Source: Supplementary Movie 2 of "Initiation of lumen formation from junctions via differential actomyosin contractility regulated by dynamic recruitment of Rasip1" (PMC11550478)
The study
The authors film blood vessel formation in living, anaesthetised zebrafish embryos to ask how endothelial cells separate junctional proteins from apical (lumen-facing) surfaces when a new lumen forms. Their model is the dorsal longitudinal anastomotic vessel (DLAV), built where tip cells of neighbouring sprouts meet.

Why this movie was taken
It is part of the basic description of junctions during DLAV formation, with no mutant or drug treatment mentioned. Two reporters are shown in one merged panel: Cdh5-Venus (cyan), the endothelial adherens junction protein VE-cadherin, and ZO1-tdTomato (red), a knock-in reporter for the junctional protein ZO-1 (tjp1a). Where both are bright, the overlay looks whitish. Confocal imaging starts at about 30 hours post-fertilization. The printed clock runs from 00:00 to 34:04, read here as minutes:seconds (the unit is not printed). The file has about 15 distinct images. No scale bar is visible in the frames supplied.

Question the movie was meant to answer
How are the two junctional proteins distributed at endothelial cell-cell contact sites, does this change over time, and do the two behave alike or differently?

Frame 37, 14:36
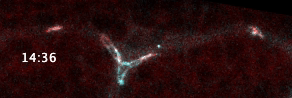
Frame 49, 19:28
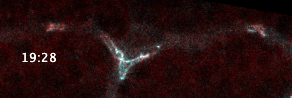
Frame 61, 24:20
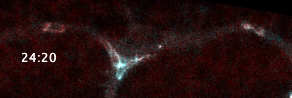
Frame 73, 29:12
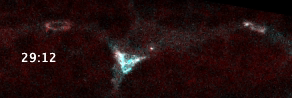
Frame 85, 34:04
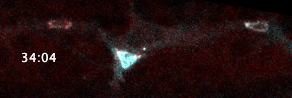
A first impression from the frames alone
Opposite remodelling in one vessel: the sprout contact goes from outlined to filled while the lateral contacts go from filled to outlined. Seen: in the same period in which the left contact (frames 61-80) and then the right contact (frame 85) become rims around dim centres, the sprout changes from thin lines around a dim face to an almost uniformly VE-cadherin-filled triangle. ZO-1 also brightens there. Known: lumen formation needs junctional proteins cleared from the apical face. Inference: clearing is locally controlled, not a vessel-wide switch, and the sprout may be losing a cleared face or storing junctional protein in a plaque. A face-on or folded contact could give the same picture.

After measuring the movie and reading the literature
One vessel contact condenses while two neighbours open
In one filmed fish vessel, two small cell contacts hollow into rings while the larger junction network between them shrinks and looks solid, probably because its junction protein is crowded into less space; shrinking of such contacts has been reported before.

First, what could not be tested. The film is a flattened overlay without z information, raw counts, a myosin or apical marker, or frames after 34:04. Contraction versus tilt, cause, total protein and reopening are therefore open. Everything below about the sprout is one event in one vessel.

New contacts between tip cells begin as junctional patches and hollow into rings. Both lateral contacts here do so (2 of 2): left Cdh5 core/rim falls from 2.3 to 0.84 (frames 40-76), and the right, after fluctuating, passes below 1 at frames 82-88 (a cruder mask in a check was less clear, but the rings are visible). This is the paper's own result.

The sprout (1 of 1) goes the other way, but not as first described. It starts as a three-armed network of lines, not a single cleared face, and draws its arms in. From frame 52 to 88 its hull shrinks by 19-47% depending on threshold, and mean Cdh5 rises, for example from 80 to 136. Summed Cdh5 rises much less in most masks: 3-8%, 12%, 17%, but 28% in one. Crowding of existing protein is thus the main reading, and strict conservation is not shown. The solid look is partly clipping (1 to 19% saturated pixels); ZO-1 keeps lines and gaps.

True contraction of the network is my best explanation (about 0.6); tilt or folding is the main rival (0.25). Myosin as the driver is inferred only. The claim that clearing is controlled locally is untested, because the three contacts differ in age and kind.

Other movies do not repeat the filling: 0 of 3 sprout compartments in Movies 1 and 15 fill. One of three, Movie 15 right, shows higher density at smaller area (rho -0.62), but its total is not constant. Area versus total is +0.45, +0.94 and +0.76 in the three, and Movie 1's core/rim has the opposite sign; two of these masks are clipped.

The nearest known work, PMC11564304 from the same group, already reports that tip-tip and tip-stalk rings alternately expand and constrict, and that immature wild-type rings collapse. The source paper reports constriction of a whole compartment (Fig. 6E) and ring-to-patch change in 1 of 15 wild-type cells. What remains new is a single two-colour example with neighbours opening at the same time. It is a minor addition.

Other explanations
1. Tilt or folding of the contact in a flattened stack: about 0.25. For: stacks were flattened by maximum or sum projection, and a sum projection would keep the total under tilt; ZO-1 lines and gaps persist. Against: arms shorten on both sides. Not excluded; this is the first reader's own caveat.
2. New Cdh5 added to the face (plaque, or failed clearing): about 0.1. For: bright Cdh5 centre, total up 3-28%, clipping hides more. Against: ZO-1 gains less than density requires; no cleared face was shown at the start.
3. Display saturation alone: about 0.03; it explains the uniform look, not the area loss or the unsaturated ZO-1 rise.
4. Focus drift or bleaching: about 0.02; red background falls 46 to 27, opposite to the brighter ZO-1.
5. Clearing is locally controlled rather than vessel-wide: not tested. The contacts differ in age and kind, and there are only three.

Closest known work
PMC11564304 (opened; text only, figures not viewed): nearest. Same group and vessel, ZO1-tdTomato; sizes of tip-tip and tip-stalk rings over 4 h from 30 hpf show intermittent decreases read as oscillating expansion and constriction; Fig. 5A describes collapse of immature wild-type rings with Myl9a enrichment. Left as new: one two-colour example in which a sprout network condenses and its Cdh5 face looks filled while two neighbours open.
PMC11550478 (source, opened): whole-compartment constriction, ring-to-patch in 1/15 wild-type cells.
PMC8380458 (opened): collapsed and reticulated rings in rasip1 mutants.
PMC6119192 (opened): VE-cadherin spreads in junction-based lamellipodia while ZO-1 stays at the junction, a possible alternative for a Cdh5-rich face with ZO-1 lines.
PMC6291457 (opened): fly amnioserosa, junctions shorten with apical area and excess is removed by endocytosis; different tissue.

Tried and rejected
Core/rim ratio for the sprout: the node of the three arms lies in the core, so it reads 1.2-2.5 while the sprout still looks like lines, and it correlates negatively with area (-0.77) for that reason. Enclosed-hole counts were small and noisy. Movie 1 tracking: ring drifts out of the box; area versus mean -0.27, not significant. Movie 15 left: mask clipped at the panel edge; area versus mean -0.17, not significant. Movie 15 right: area versus mean -0.62, but the mask fragments after frame 130 and the total varies (CV 0.14). Bottom line: no clean second measurement of conserved total exists. All values are 8-bit compressed display values.

